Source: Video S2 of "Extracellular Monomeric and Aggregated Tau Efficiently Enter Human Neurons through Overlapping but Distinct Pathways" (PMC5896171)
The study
The authors add purified recombinant human tau (P301S variant), either monomeric or heparin-aggregated, to the medium of cerebral cortex excitatory neurons derived from human induced pluripotent stem cells. They use labelled tau, live imaging, fixed-cell staining, inhibitors and antibodies to study whether and how tau gets into the neurons.

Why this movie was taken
It follows individual labelled objects at short intervals, unlike the 10-min intervals of the other live assays. Neurons, 80 days after induction, had been incubated for 4 h with aggregated tau-pHrodo (1.2 µg/mL in the video and figure legends; the main text says 0.7). Gray is bright field. Red is pHrodo on tau, a pH-sensitive dye that is brighter at low pH, as in late endosomes and lysosomes. Single panel, merged channels, Opera Phenix confocal system, 40× objective. One image per second, played at 2.5× speed. No clock or scale bar is visible in the frames supplied.

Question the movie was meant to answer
Where is the tau-pHrodo signal in these neurons, and does its position change over seconds, and if so how?

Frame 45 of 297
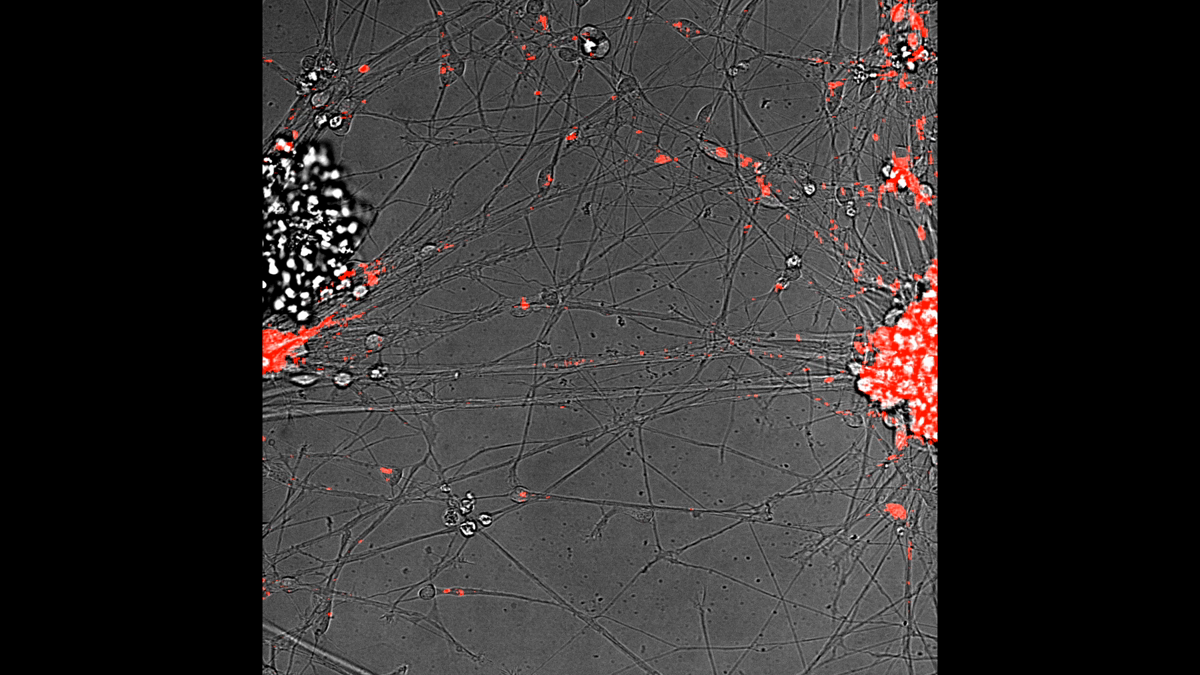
These human cortical neurons, 80 days after induction, have gathered many of their cell bodies into dense clusters joined by thick neurite bundles, with single neurons and a fine mesh of processes between. Neurons take up extracellular material by endocytosis. In axons generally, endosomes acidify as they mature, and dynein carries many of them along microtubules toward the degradative lysosomes concentrated near the soma, while kinesins drive outward movement. Tau-pHrodo brightens in acid, so it favours aggregates in late endosomes and lysosomes over those in neutral medium; imaging each second tests whether such compartments travel.

After 4 h, much tau already appears to be in acidic compartments. Isolated somata hold compact signal, often to one side of the cell body or at the base of a process, as expected of perinuclear lysosomes. Small separate puncta line up along the bundles leaving the large labelled cluster, which suggests vesicles within neurites, though one merged image cannot exclude tau stuck to the surface. That cluster glows almost throughout, probably because many loaded cells overlap. The other large cluster is mostly unlabelled, and some isolated cells are rounded and refractile, probably dying, so uptake or cell health varies. Whether any punctum moves, and which way, a single frame cannot say.

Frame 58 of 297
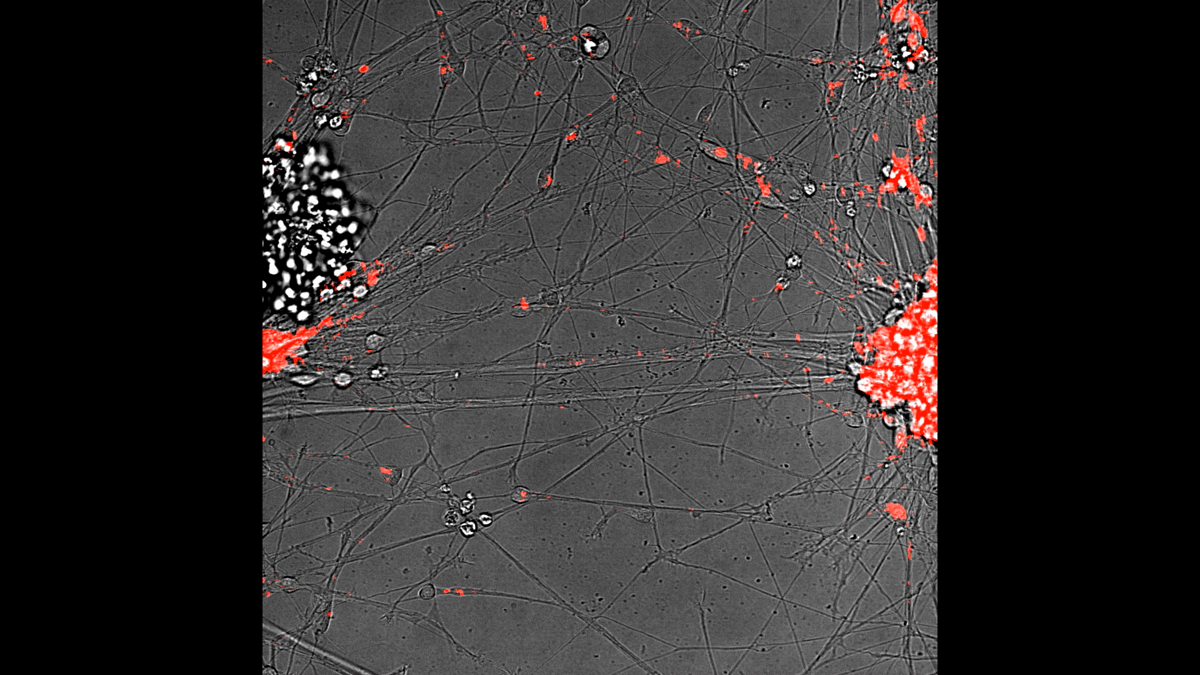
Acidified tau cargo behaves differently in the two parts of these neurons: compact stores in the somata stay put, while some small puncta in the processes shift within about 1 s, since only one new image separates these frames. On the bundle leaving the labelled cluster, what is probably one tau-pHrodo punctum lies nearer the cluster by about 3 µm (taking the field as the roughly 320 µm usual for a 40× objective on this system), while its neighbour shifts much less. Farther out on the same bundle, a bright punctum lies about 1 µm farther from the cluster. The neurites hold still, so drift or process movement does not explain this.

That fits late endosomes or lysosomes carried by motors on microtubules, and it weakens surface sticking as the explanation for those puncta. Many others are unmoved and could be paused vesicles, anchored lysosomes or surface tau. On the thin process linking two upper isolated somata, a spot appears midway where none was visible; it could have arrived, or come into focus. One step cannot tell a sustained run from a jiggle, and nothing shows net delivery to the somata.

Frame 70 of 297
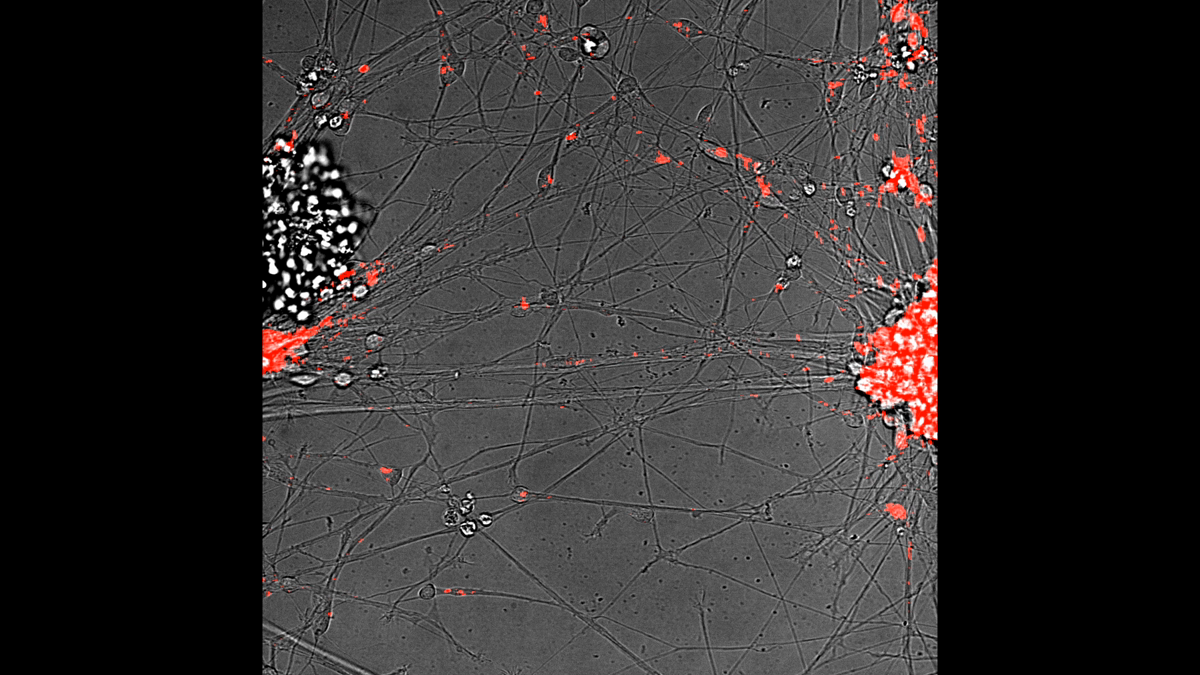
Acidified tau cargo continues its runs within the neurites while the stores in the somata stay in place. On the bundle leaving the labelled cluster, the tau-pHrodo punctum that had advanced toward the cluster takes a second, similar step the same way, again about 3 µm in roughly 1 s. Farther out, the bright punctum moves another 2 µm away from the cluster. Two consecutive steps in the same sense are what a motor-driven late endosome or lysosome would show, and opposite steps on one bundle argue against drift or bulk flow.

Dynein and kinesin could both contribute, but the bundle probably mixes neurites of opposite orientation, so movement toward this cluster need not be retrograde. Puncta beside these two, and those beside the lower isolated soma, largely hold position. A longer, finely spaced row of spots also shows where many processes cross, but the cells are slightly sharper in this image, so a small focus change could have revealed puncta already there, and I do not count it as transport.

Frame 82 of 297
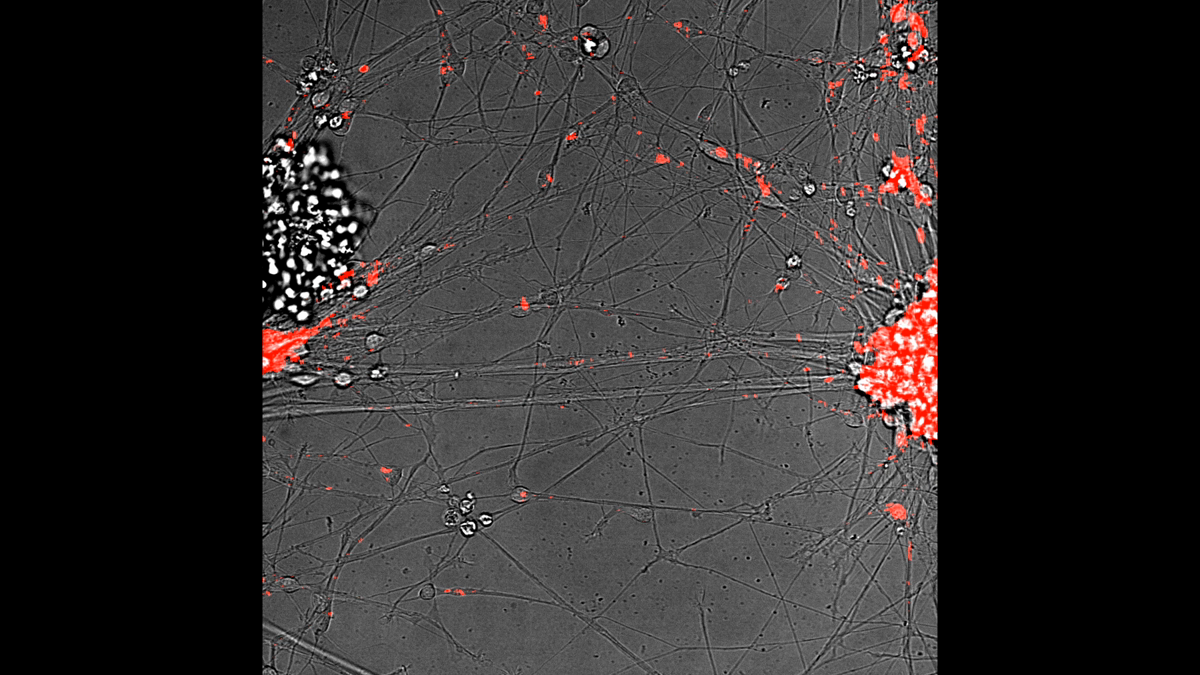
Acidified tau cargo keeps travelling on some neurites over this single new image, about 1 s later. The bright tau-pHrodo punctum on the thick bundle takes a further step of about 2 µm away from the labelled cluster, its third in a row. On the thin process linking the two upper isolated somata, the punctum nearest the lower soma moves farther from that soma, and a spot begins to separate from the store at the other end. A late endosome or lysosome pulled steadily along a microtubule explains the repeated steps well, because neighbouring puncta and the neurites themselves stay still.

The punctum that had been advancing toward the labelled cluster is no longer visible; it may have left focus, dimmed or merged with another. The row where processes cross has thinned and the neurite descending from the chain of labelled somata has gained puncta, but the cells are softer in this image, so these two changes probably reflect focus. The somatic stores hold position, consistent with anchored lysosomes, and show no clear gain.

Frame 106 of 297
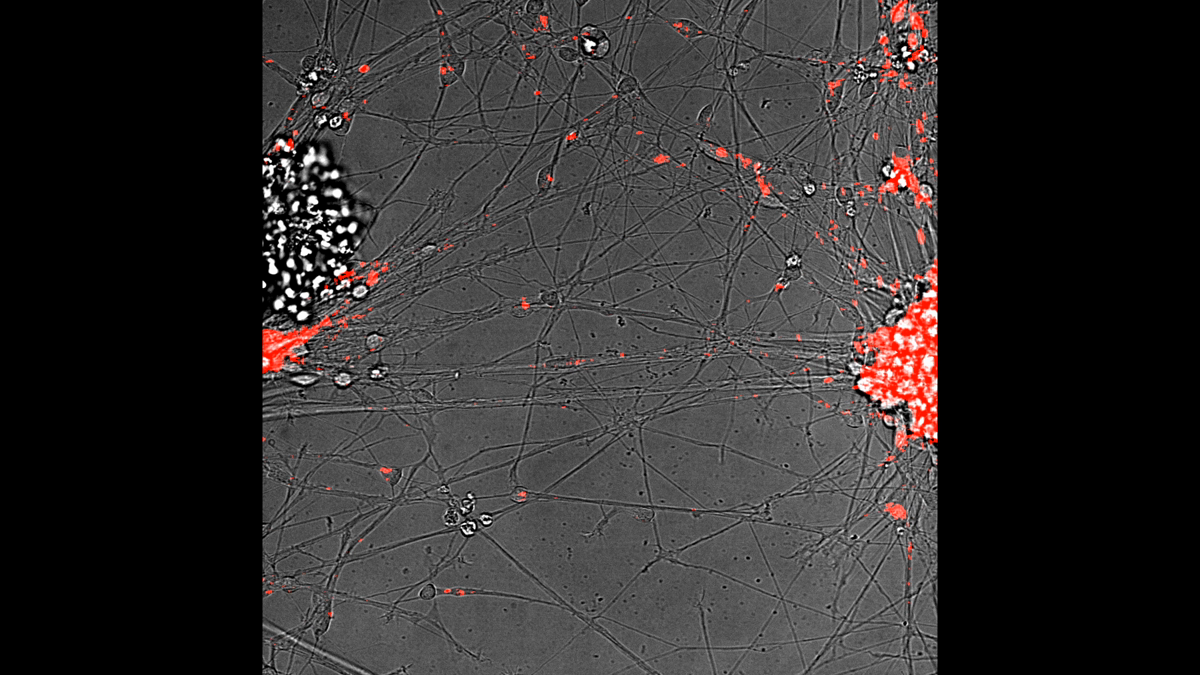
Acidified tau cargo travels in both directions along one process. On the thin process linking two upper isolated somata, one tau-pHrodo punctum keeps moving away from the lower soma, another ahead of it moves the same way, and a third leaves the store at the upper end and heads toward them, over two new images (about 2 s). Opposing runs beside parked stores fit late endosomes or lysosomes drawn by motors on microtubules; they could be in one neurite, driven by dynein and kinesin, or in two neurites lying together. On the thick bundle, the bright punctum continues away from the labelled cluster at about 2 µm per second.

Several somata are more sharply outlined at 106, so a focus shift probably accounts for the new spots where the processes cross and for the loss on the neurite descending from the labelled chain. The sharper outlines help with location: in several upper somata, tau-pHrodo lies within the cell-body outline and often to one side, consistent with perinuclear lysosomes.

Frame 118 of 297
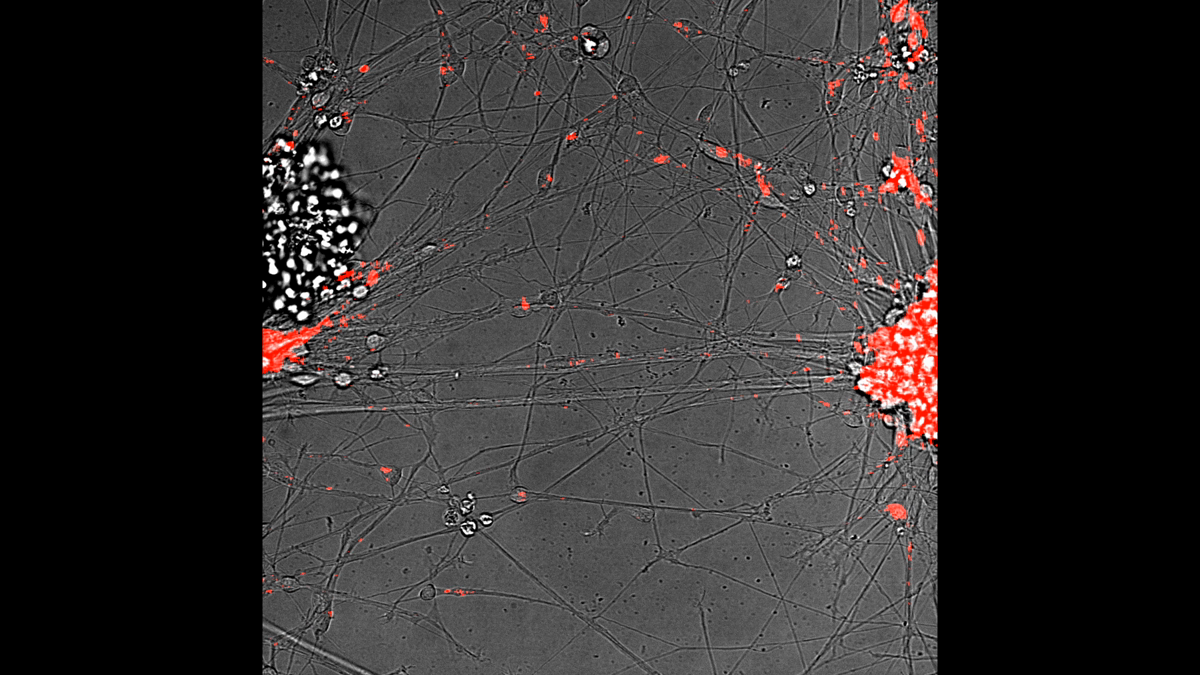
Acidified tau cargo moves outward along a process whose parent soma can probably be identified. An isolated lower soma holds a compact tau-pHrodo store at one side and sends out a long straight process; a single punctum on that process now lies about 3 µm farther from the soma than at 106, about 1 s earlier. If this process belongs to that soma, a late endosome or lysosome is moving outward, as kinesin would carry it in an axon; a passing neurite of another cell cannot be ruled out.

On the thick bundle, the bright punctum takes another 2 µm step away from the labelled cluster. The thin process linking the two upper isolated somata keeps its puncta, and the one nearest the lower soma has paused. Puncta along the process beside the other, rounded lower soma briefly spread into a longer row. The neurite descending from the labelled chain regains spots, but the cells are softer here than at 106, so focus probably explains that. The large somatic stores persist.

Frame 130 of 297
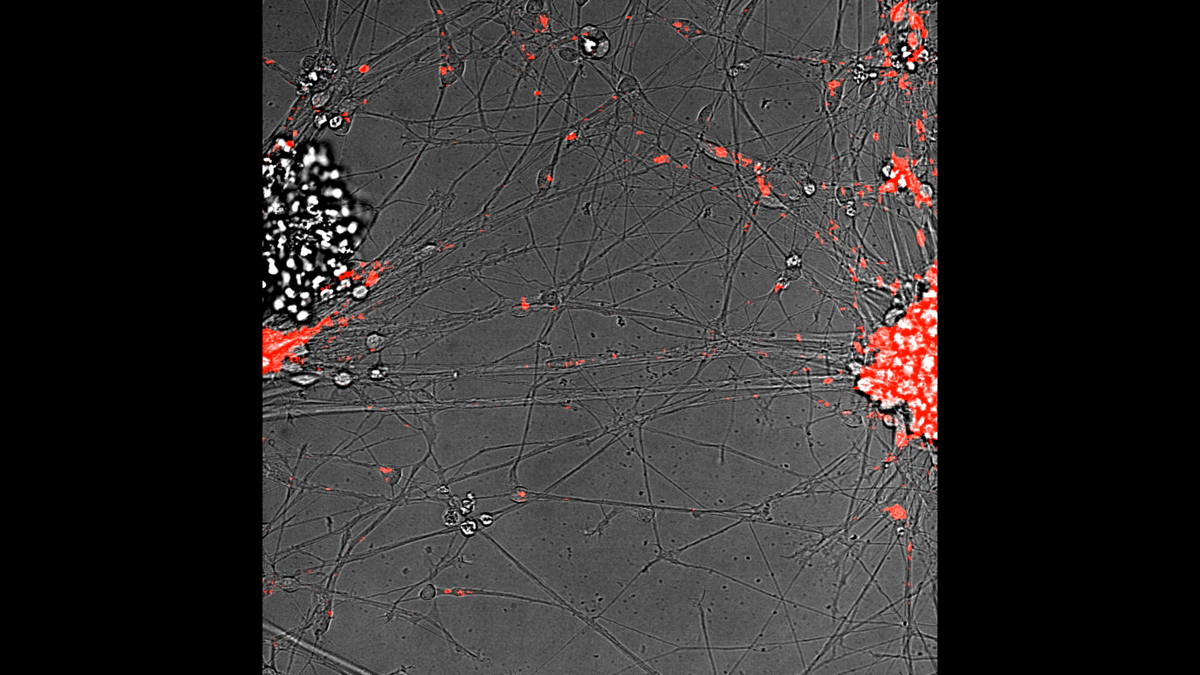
Acidified tau cargo moves toward and away from the labelled cluster along the same thick bundle, about 1 s after the previous image. Close to the cluster, a small tau-pHrodo punctum advances about 2 µm toward it, while farther out the bright punctum moves slightly farther away, now slower and close to the row in the middle of the bundle. At the row's far end, an outlying punctum also shifts outward. On the process of the isolated lower soma with the compact store, the travelling punctum moves about 2 µm farther from the soma.

Opposite movements beside unmoved puncta favour motor-driven late endosomes or lysosomes over drift or bulk flow. The row itself keeps the same stretch and number of spots, so this is not cargo spreading along the bundle. Extra faint spots where the processes cross coincide with a slightly sharper image and could simply have come into focus. Puncta beside the rounded lower soma regroup into a shorter, more clumped row. Somatic stores persist with no clear gain, so net delivery to them remains undemonstrated.

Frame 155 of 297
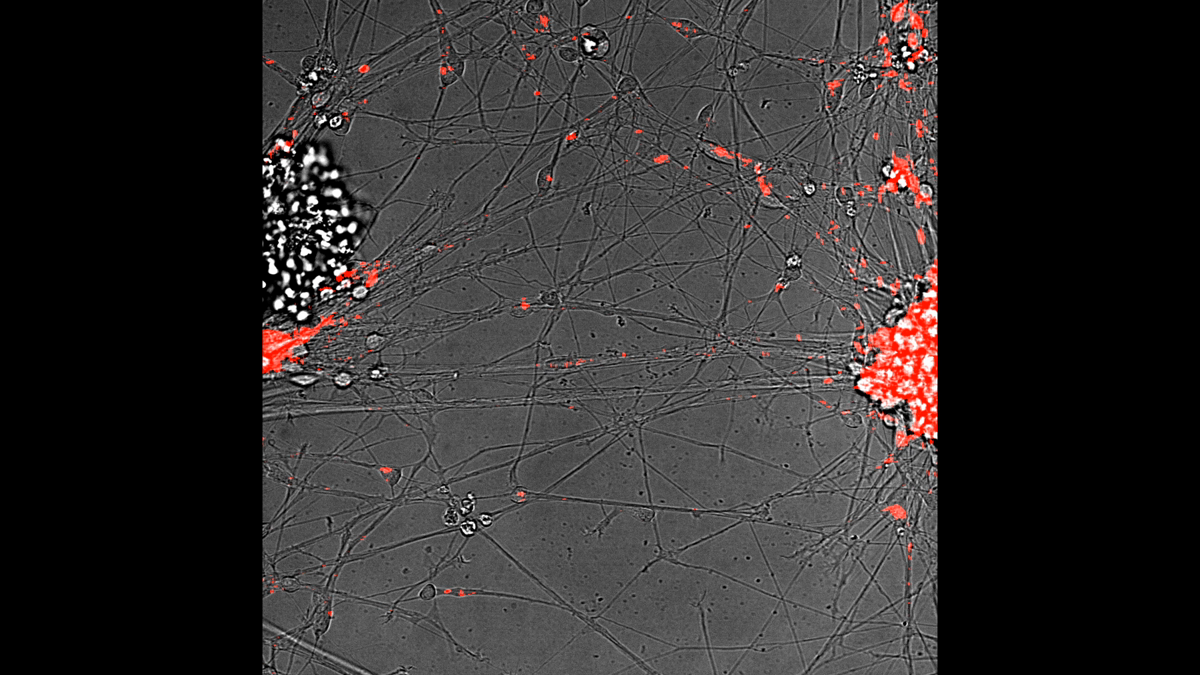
Individual tau-carrying organelles reverse, start and pass neighbours over two new images, about 2 s. On the thick bundle, the bright tau-pHrodo punctum just beyond the row, which had been travelling away from the labelled cluster, turns back and moves about 4–5 µm toward it. At the row's far end, the outlying punctum also turns back, toward the row. Nearer the cluster, a small punctum continues toward it, and a close pair begins to separate. On the process running from the labelled chain toward that cluster, a parked punctum sets off toward the cluster by 155.

Reversal within one or two seconds is typical of late endosomes and lysosomes that carry dynein and kinesin together (PMC9452499 reviews such two-way transport), although the motors are not imaged here. Drift cannot explain it, because most of the row and many other puncta keep their places. The puncta on the process linking the two upper somata stay where they were and only look fainter in the sharper image. Somatic stores show no net delivery or release.

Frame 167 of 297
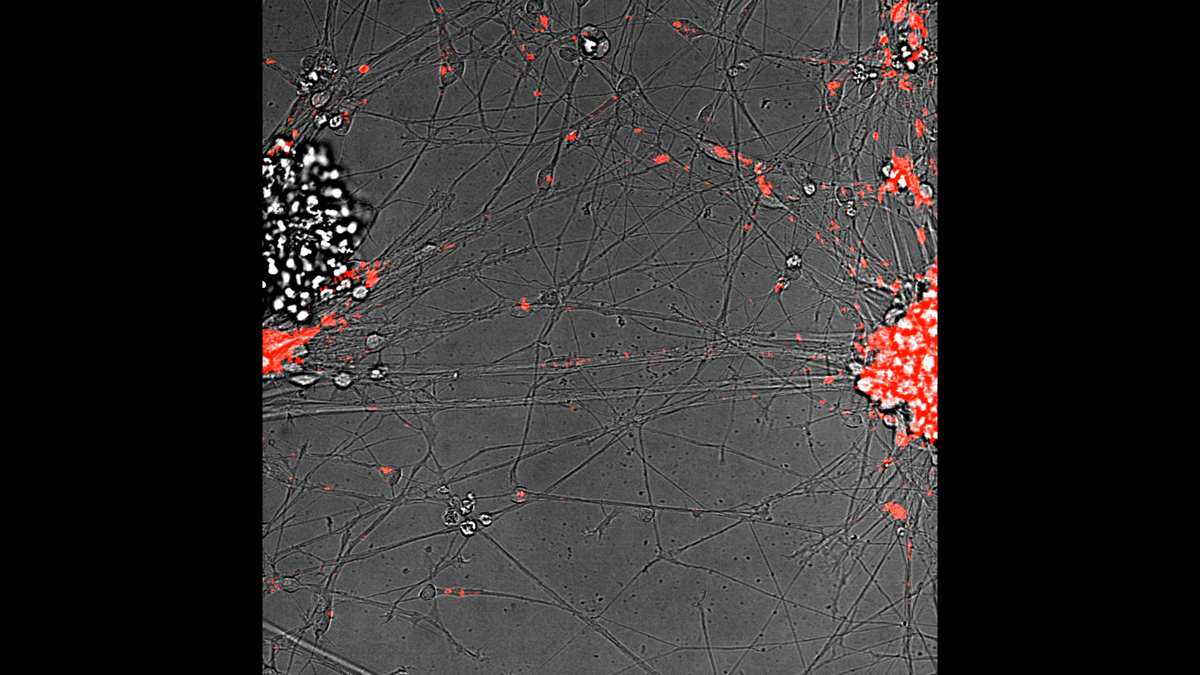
Several acidified tau cargoes are now running at once while others stay parked, over one new image (about 1 s). On the process from the labelled chain, the tau-pHrodo punctum that had set off moves another 2 µm toward the labelled cluster. On the thin process linking the two upper isolated somata, the punctum that had paused resumes its course away from the lower soma. On the thick bundle, the small punctum approaching the cluster draws up beside a larger, unmoved neighbour, and one member of the pair behind it moves the same way while its partner stays.

Runs resuming in their earlier direction after a pause fit motor-driven late endosomes or lysosomes on microtubules better than random jiggling. The row in the middle of the bundle keeps its place, and the outlying punctum at its far end continues back toward it. On the isolated lower soma's process, the punctum that went outward is now slightly nearer that soma. Somatic stores hold position without clear gain.

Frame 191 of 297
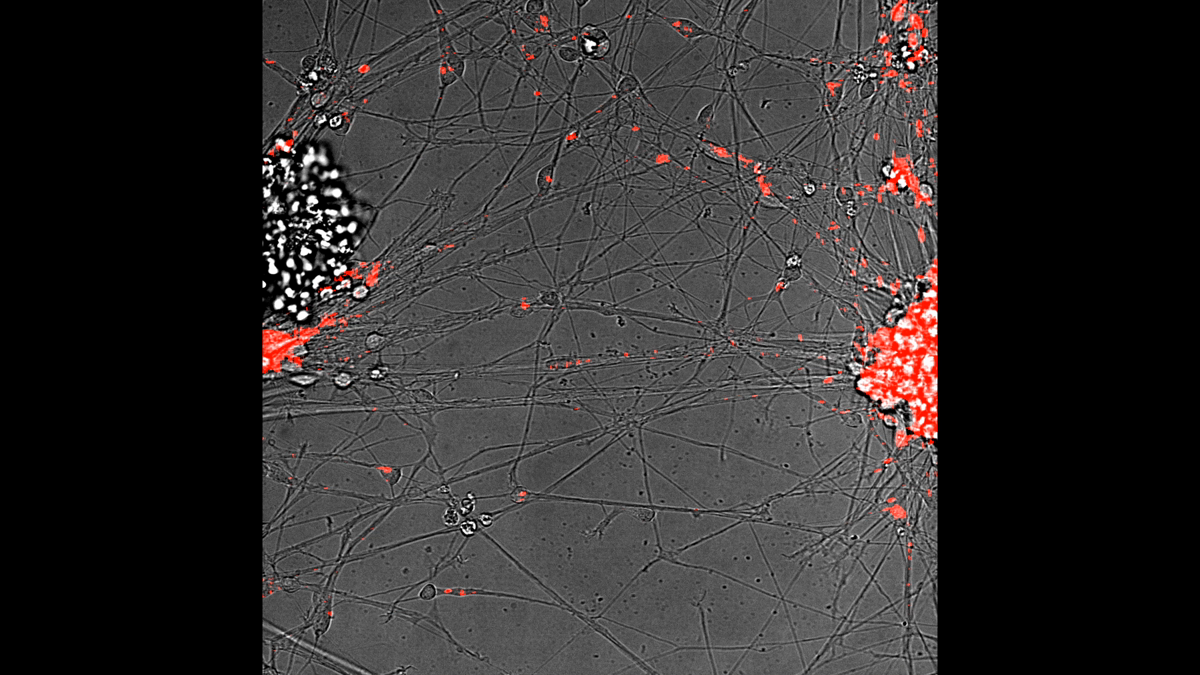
Acidified tau cargo runs steadily on several neurites over two new images, about 2 s. The leading member of the former close pair on the bundle toward the labelled cluster advances in two equal steps of roughly 2 µm, which is why the pair now looks scattered. On the process linking the two upper isolated somata, a tau-pHrodo punctum keeps moving away from the lower soma. Elsewhere on the thick bundle, a punctum that had been parked starts moving away from the labelled cluster, and the outlying punctum at the far end of the row reaches the row and joins it.

Late endosomes or lysosomes on microtubule motors explain these continuing, oppositely directed courses. The row therefore holds parked organelles that others can join, and it keeps its stretch. By contrast, the fading of a spot on the neurite descending from the labelled chain and the new spot where processes cross coincide with sharper upper somata, as at 106, so a focus shift probably caused both. Somatic stores persist without clear gain.

